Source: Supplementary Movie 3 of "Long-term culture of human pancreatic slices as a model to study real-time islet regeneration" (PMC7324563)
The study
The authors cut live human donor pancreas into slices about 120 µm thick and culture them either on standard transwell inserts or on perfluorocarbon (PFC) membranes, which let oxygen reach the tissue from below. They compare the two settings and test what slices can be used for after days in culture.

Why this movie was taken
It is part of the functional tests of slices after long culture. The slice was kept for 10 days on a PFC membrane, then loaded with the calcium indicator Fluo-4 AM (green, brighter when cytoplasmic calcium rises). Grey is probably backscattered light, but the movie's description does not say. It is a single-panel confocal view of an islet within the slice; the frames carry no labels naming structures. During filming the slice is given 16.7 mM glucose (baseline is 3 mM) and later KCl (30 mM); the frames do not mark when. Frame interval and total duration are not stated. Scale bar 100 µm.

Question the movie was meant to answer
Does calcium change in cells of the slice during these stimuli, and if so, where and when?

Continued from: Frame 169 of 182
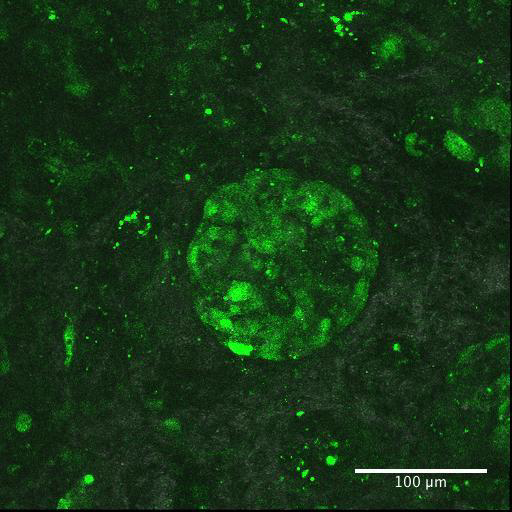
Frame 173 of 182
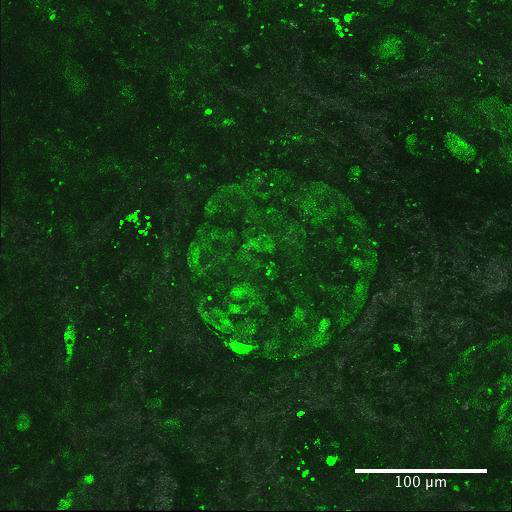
The islet is beginning to clear the calcium that KCl brought in, and its cells recover at different rates. The upper-right interior cluster, one of the last to respond, fades stepwise from the first frame after the label disappears. The upper-left rim cell and a small granular cell near the centre brighten for one more frame before falling, so some cells were still rising as others recovered. The lower-left interior group shrinks and splits into smaller bright areas, and the lower-left rim cell that led the response dims. As potassium washes out, membranes should repolarise and voltage-gated channels close, leaving pumps to remove calcium; channel inactivation could also contribute.

The central strip, part of the left rim and a lower-right rim cell stay raised, so recovery is incomplete. The very bright lower-edge patch barely changes, as it would if heavily dye-loaded or damaged.

Most exocrine signals hold steady, though the rounded cell far up and left becomes diffuse, so the decline is concentrated in the islet.

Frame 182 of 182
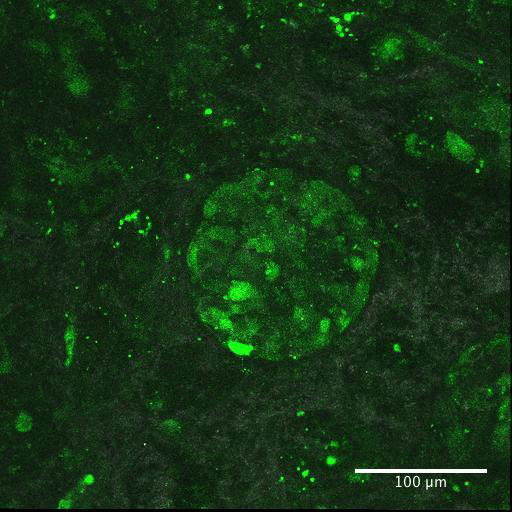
Most of the islet keeps clearing calcium after KCl, while a few cells return to their own activity. The upper-right interior softens further and the central strip fades stepwise but stays above its level before KCl, consistent with closing voltage-gated channels and slow recovery. The lower-left interior group instead gathers into a compact patch that brightens over the last few frames, much like its activity before any stimulus. A small central cell fills late and is already dimming, and a cell at the lower-right rim brightens only now. The granule cluster left of the islet also changes shape, so a slight focus shift may add to these differences.

In the exocrine tissue, the rounded cell far up and left becomes compact again, and a long thin process, probably stromal, appears beyond the islet's upper right.

Overall, KCl gave the only sustained, widespread islet rise, so many cells probably kept working calcium channels after 10 days. During high glucose the islet showed only brief, partial shared flashes and no lasting rise, leaving glucose sensing or coupling uncertain, while single islet cells cycled and exocrine and stromal cells signalled throughout.

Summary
In working beta cells, glucose metabolism closes K-ATP channels, and the resulting depolarisation admits calcium; KCl depolarises the membrane directly. During the probable 3 mM glucose baseline (frames 1 to 24), islet cells changed calcium one by one. An elongated left-interior cell and cells in the lower-left group switched abruptly on and off, as if bursting. Exocrine and stromal cells fired separate transients, some passing to neighbours, probably through store release. The optical section drifted over roughly the first 20 frames, so slow early changes are uncertain.

The "16G" label runs from frame 25 to 121. The same cells kept cycling, and brief shared flashes took in about 14% of the islet at frame 38, 24% at 53, 19% at 60 and 14% at 77, without exocrine cells joining. None lasted more than a frame or two. A field-wide veil brightened islet and surroundings equally around frames 31-55 and is not a response. Another flash came at frame 132, after the label.

"KCl" runs from frame 153 to 168. A lower-left rim cell rose from 157, the lower-left group from about 159, the upper-right interior from about 160, and central cells at 166; the upper-left rim cell peaked at 170. Much of this then fell as channels probably closed and pumps cleared calcium, with about 15% of the islet still raised at the end.

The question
Yes for KCl, unresolved for glucose. About 40% of the islet area stands above its pre-KCl level at frames 167-170, against about 1% of the exocrine area. A slight focus shift overlaps this period, but single-frame jumps and the fall afterwards are hard to explain that way. In the paper's companion movie, another islet also brightens in KCl while its exocrine tissue does not, and that exocrine tissue then responds to carbachol; acinar and stellate cells elsewhere do not respond to potassium depolarisation [PMC6046068].

High glucose gives no sustained rise: after allowing for the surroundings, the islet stays near its baseline level and then slowly declines, perhaps by bleaching. The brief shared flashes were larger than any seen in baseline, so glucose may have favoured them, but the baseline is only 24 frames and one flash came after the label. Exocrine and stromal transients occur throughout with no clear tie to glucose or KCl. A longer stable baseline, a known frame interval and cell-type staining are needed.

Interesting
1. Some islet cells act as independent pacemakers. The left-interior cell switches on roughly every 8 to 15 frames and is on for a similar share of frames before, during and after high glucose (0.58, 0.60, 0.55). The rhythm is clear; identity is uncertain. Mouse alpha cells oscillate at low glucose through L-type channels [PMC3471958], but spontaneously active beta or delta cells are possible. Diazoxide and nifedipine, then insulin, glucagon and somatostatin staining of the same cells, would test this.

2. Brief shared flashes at 38, 53, 60, 77 and 132 suggest weak coupling. The larger ones exceed what independent timing would give; the glucose link is a guess. Repeating glucose steps in the same islet, with a gap-junction blocker, would test whether glucose and connexin-36 set their rate.

3. Exocrine sites refire in place: the diffuse band left of the islet fires near frames 61, 76, 91, 104 and 117, and the rounded cell far up and left near 65, 107, 123 and 155. Refiring is well supported; IP3-driven store release with local ATP or gap-junction spread is a guess. Blocking phospholipase C, degrading ATP with apyrase or blocking gap junctions would separate these, with amylase, CK19 and vimentin staining for cell type.

4. KCl recruits the lower-left rim early and the centre and upper rim late. Potassium delivery, coupling or excitability could set this order. Repeated pulses from different flow directions, with a tracer dye, would show whether it follows diffusion or stays fixed to particular cells.

